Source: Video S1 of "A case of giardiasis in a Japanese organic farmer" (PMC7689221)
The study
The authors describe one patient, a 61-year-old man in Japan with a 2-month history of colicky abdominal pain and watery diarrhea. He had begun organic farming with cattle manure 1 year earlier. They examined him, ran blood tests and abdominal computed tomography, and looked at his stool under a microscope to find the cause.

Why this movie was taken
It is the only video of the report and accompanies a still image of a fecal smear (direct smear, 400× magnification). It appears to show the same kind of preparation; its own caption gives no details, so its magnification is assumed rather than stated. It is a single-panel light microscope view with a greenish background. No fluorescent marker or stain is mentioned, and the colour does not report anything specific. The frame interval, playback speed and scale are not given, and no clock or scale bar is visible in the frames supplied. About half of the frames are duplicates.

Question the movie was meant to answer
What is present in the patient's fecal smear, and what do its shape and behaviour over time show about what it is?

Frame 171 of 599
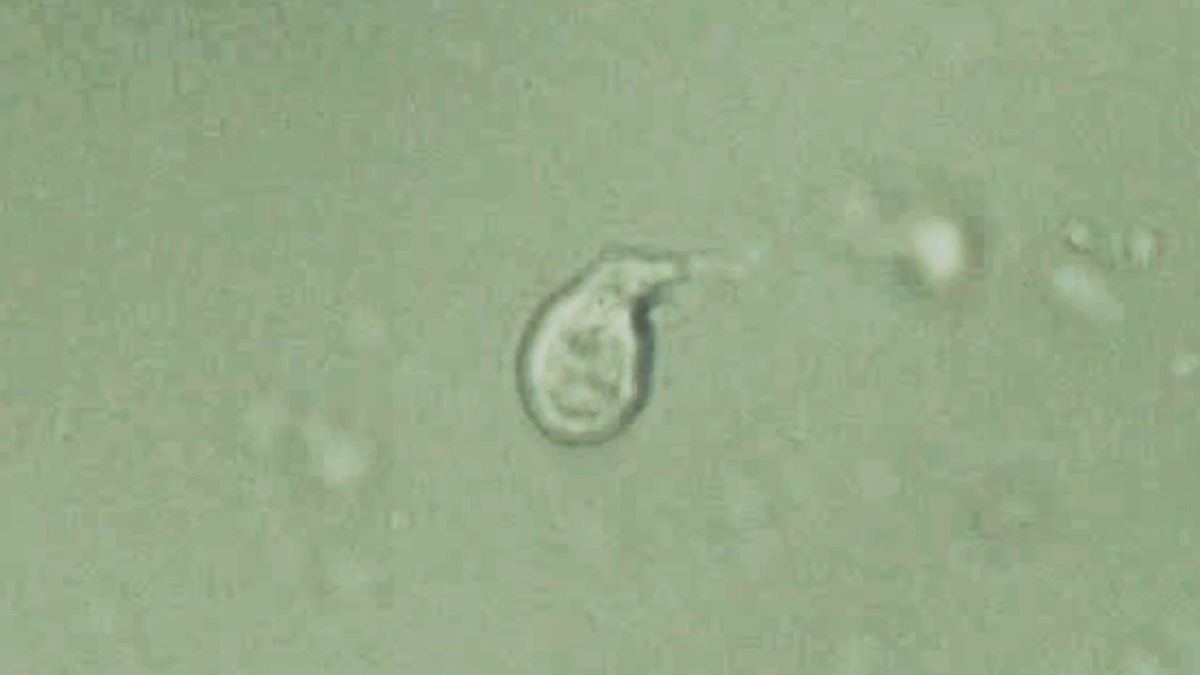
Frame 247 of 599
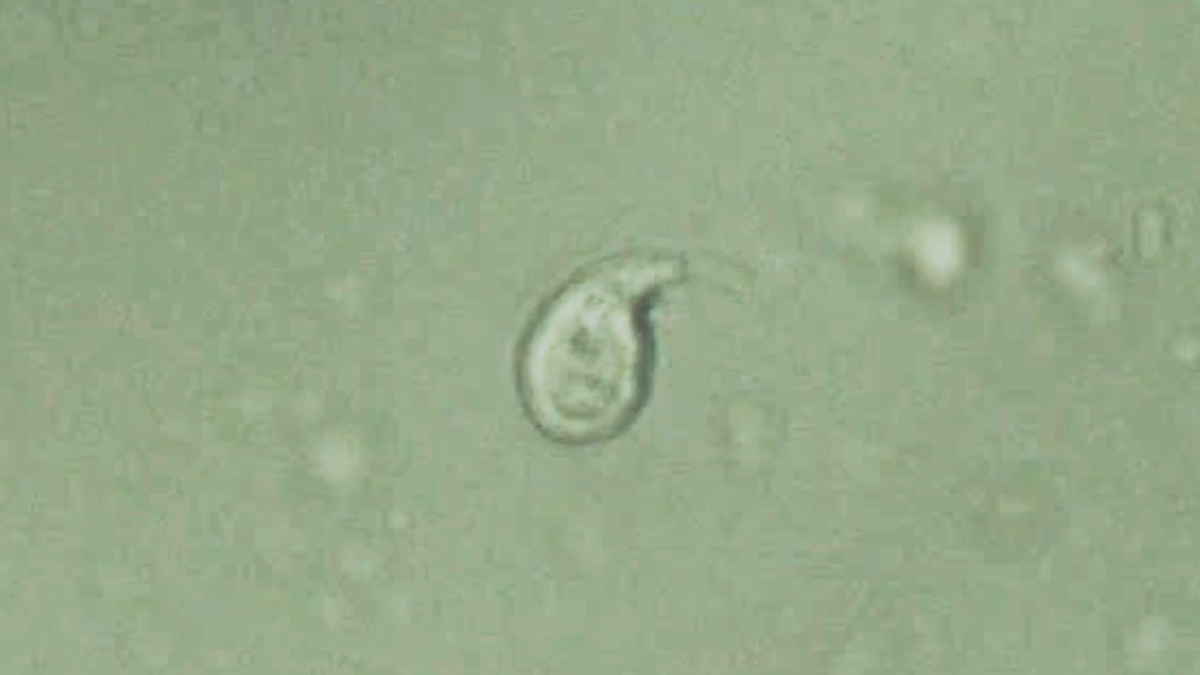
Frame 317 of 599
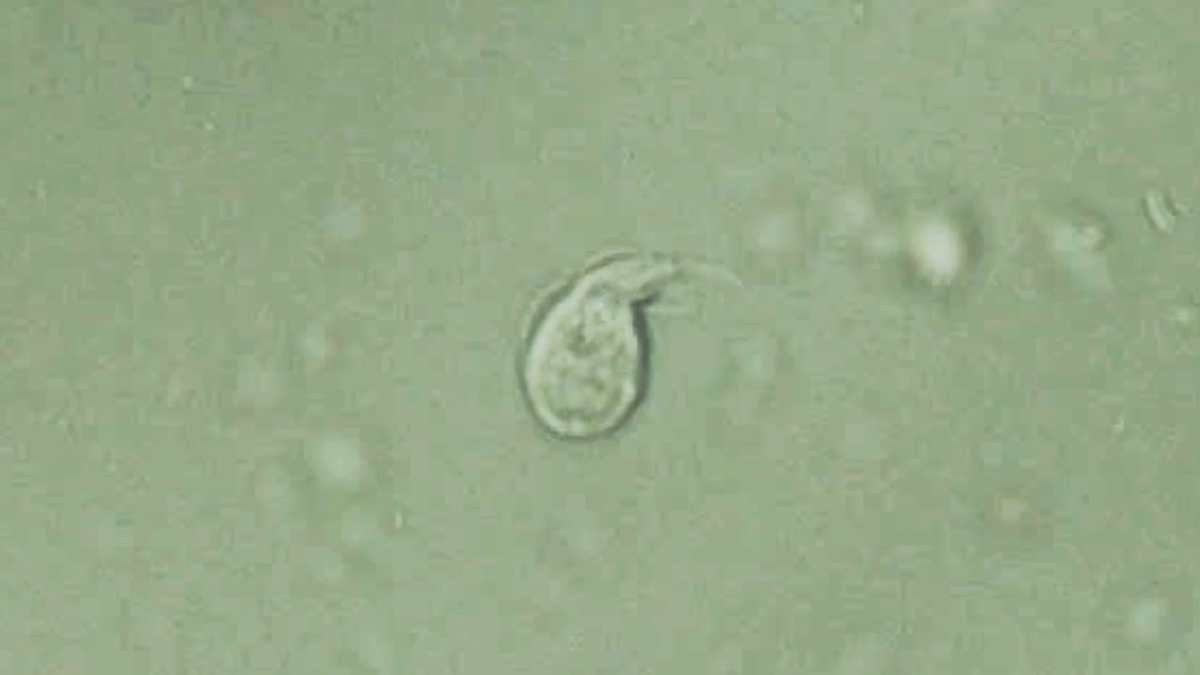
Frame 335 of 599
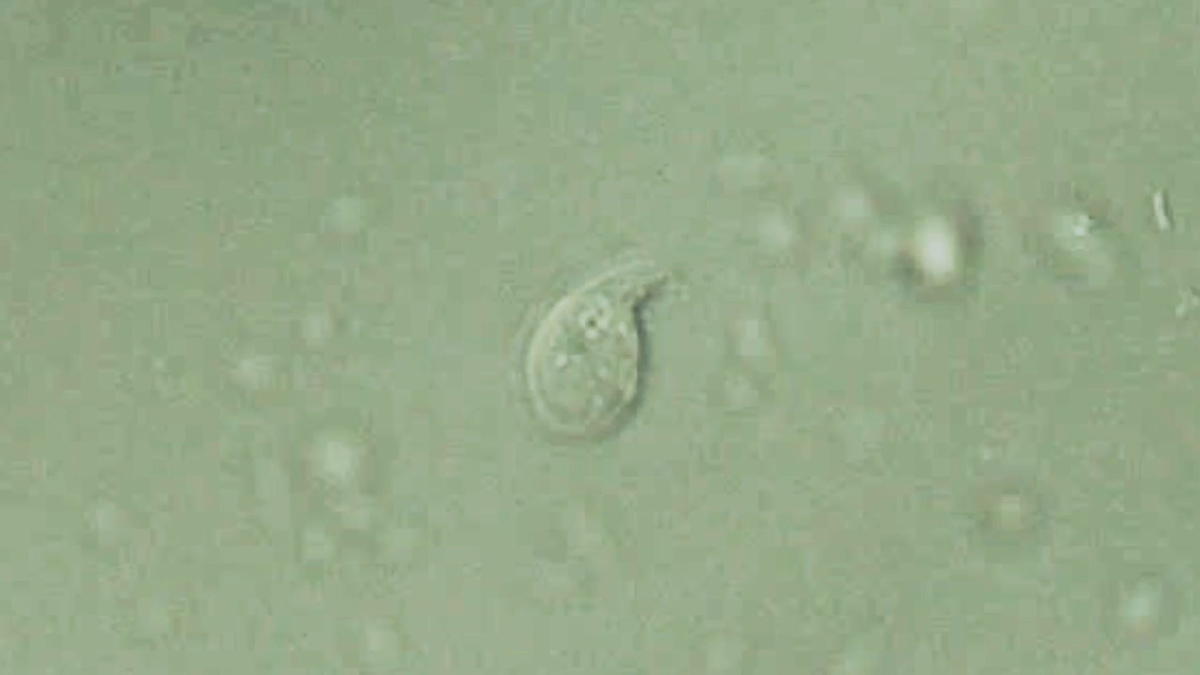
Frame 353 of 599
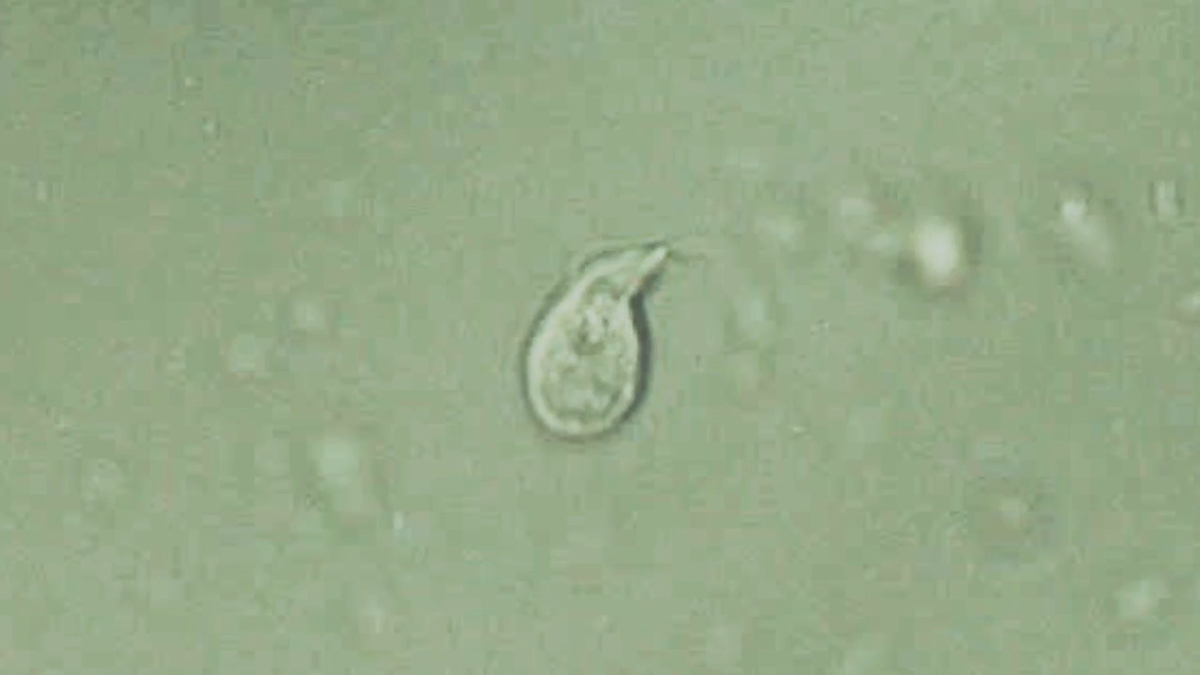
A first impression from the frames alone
The tail-base beat lies at or near the sampling limit, so its true rate may be much faster than it looks. The notes report a beat about once every four file frames (96-317) and every three to four (545-599). About half of the file frames are duplicates. If these are evenly spaced, four file frames hold only about two distinct images, so the beat is one alternation per real image, which is the fastest rhythm the movie can show. A faster flagellar beat would be aliased to a similar rhythm, and the reported slowing or speeding could be a sampling effect. Local motion with a still front supports a real cellular movement. The aliasing reading is inference. It replaces the provisional near-8 Hz estimate with an unknown frequency.

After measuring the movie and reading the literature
Giardia's tail-base beat is not undersampled as claimed
In one Giardia cell the ripple at the tail base is real and is caught in three to four different images per beat, because only 12 of about 600 frames are repeats, so the argument that it sits at the limit of the video fails, although the true speed in beats per second depends on a camera timing nobody recorded.

Limits first: this is one Giardia cell, in one movie, bending its tail aside twice. Camera interval and exposure are unrecorded, so no rate in Hz can be established and the flagella responsible cannot be identified.

The first reader saw the tail base beating every three to four file frames and argued that, as half the frames are repeats, this is the fastest rhythm the movie can show and may be aliased. The beat is real; its premise is wrong. Only 12 of 598 successive pairs are repeats, one about every 53 frames. Hidden pairing is also absent in the first hook: odd and even changes match, and images are most alike four apart. On 587 distinct images the first hook peaks at 0.245 cycle per image and the second at 0.28-0.30, while debris and background show no such peak and 0 of 558 outside blocks exceed a ratio of 2.5 in the first hook. Each beat spans 3.3 to 4.1 distinct images, which meets the reader's own refutation test.

Could a faster beat still masquerade as this one? A beat at 0.75 cycle per image would appear to run backwards, as synthetic waves confirm. In the first hook the wave runs from body to tail in 18 of 18 windows, at the shoulder and in the contents, beyond every time-shuffle. In the second hook it does so in 5 of 5, but shuffles sometimes match that. Body-to-tail is the base-to-tip direction published for ventral flagella. Three results go against a wider claim: the tail shaft shows no consistent travel (11/18 and 3/5), the notch loses it in the second hook (1/5), and the tail-up interval shows none (2/7). The wave claim is therefore confined to the tail base. A direct alias near 36 Hz cannot be tested by direction; it is only made unlikely by published rates of 9-18 Hz.

If playback is real time near 30 frames/s, the rates would be about 7 and 8-9 Hz, close to the published 9 Hz. The rate also drifts within the first hook, and a phase slip occurs near frame 203; a pause or a dropped camera frame could cause the slip.

The source paper uses the movie only to show the parasite, and none of its three images shows motion. PMC3150270 already reports rate and direction for Giardia ventral flagella. What remains is one cell's unremarkable, adequately sampled beat under the likeliest reading.

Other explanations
1. One alternation per real image because half the frames are repeats. Tests: duplicate count, parity, lag. Excluded (12 of 598). Probability <0.01.
2. Reversed alias (0.75 cycle per image, about 22 Hz at the assumed rate). Test: direction. It should look tip-to-base; 18/18 windows in the first hook look body-to-tail. It survives if the real wave runs tip-to-base, which is reported otherwise only for ventral flagella. The second hook alone excludes it weakly. Probability about 0.08.
3. Direct alias (1.25 cycles per image, about 36 Hz). Direction cannot test it: the synthetic at 1.247 is identical to 0.247. Blur would test it but exposure is unknown. Against: twice the fastest rate I read, 18 Hz. Probability about 0.06.
4. Codec, display or vibration rhythm. Test: background and debris; absent, 0 of 558 blocks. Probability <0.02.
5. The rate difference between hooks is a sampling effect. Repeats are excluded as its cause, since rates come from unique frames. Dropped camera frames are not excluded; a phase slip with a dip in amplitude near frame 203 could be a dropped frame or a pause.
The published 18 Hz would alias to 0.39, reversed, at 29.4 images/s; neither hook peaks there.

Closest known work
Nearest: PMC3150270 (opened by passages). Giardia ventral flagella beat base to tip at a mean 9 Hz; it cites earlier values of 18 Hz, sampled at 36-45 images/s to satisfy Nyquist, and links caudal flagella to tail flexing. Same: direction at the tail base, and rate only if playback is real time. Differs: identified ventral flagella, in the laboratory; here one cell in a patient's stool, with the driving flagella unidentified. Left as new: only the frame-by-frame rates of this one cell during two hooks.
PMC4931700 (opened by passages): caudal complex; no beat rate found in the passages.
PMC6992383 (opened by passages): ventral flagella keep beating in immobilised cells.
Not read: Campanati 2002, Carvalho and Monteiro-Leal 2004, Lenaghan 2011 (seen only as references); they may report caudal rates.

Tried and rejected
Half-duplicate premise. Codec rhythm. Reversed alias with synthetic waves and with time-shuffles. Tail-up interval as a third measurement: weak peak (1.6-2.6), split-half coherence 0.5, no body-to-tail travel (2/7); rejected as evidence either way. Shaft, notch and free filaments as evidence of direction: inconsistent. Axis kymograph: body-to-tip over tip-to-body 8.8 and 2.6, supportive but blotchy and without a shuffle null. The last part of a check (window peaks in the final segment, 530-599) crashed on array length; checks cover that segment. A check gave no file timing. Seven searches did not return the dedicated high-speed papers; one guessed id was unavailable.

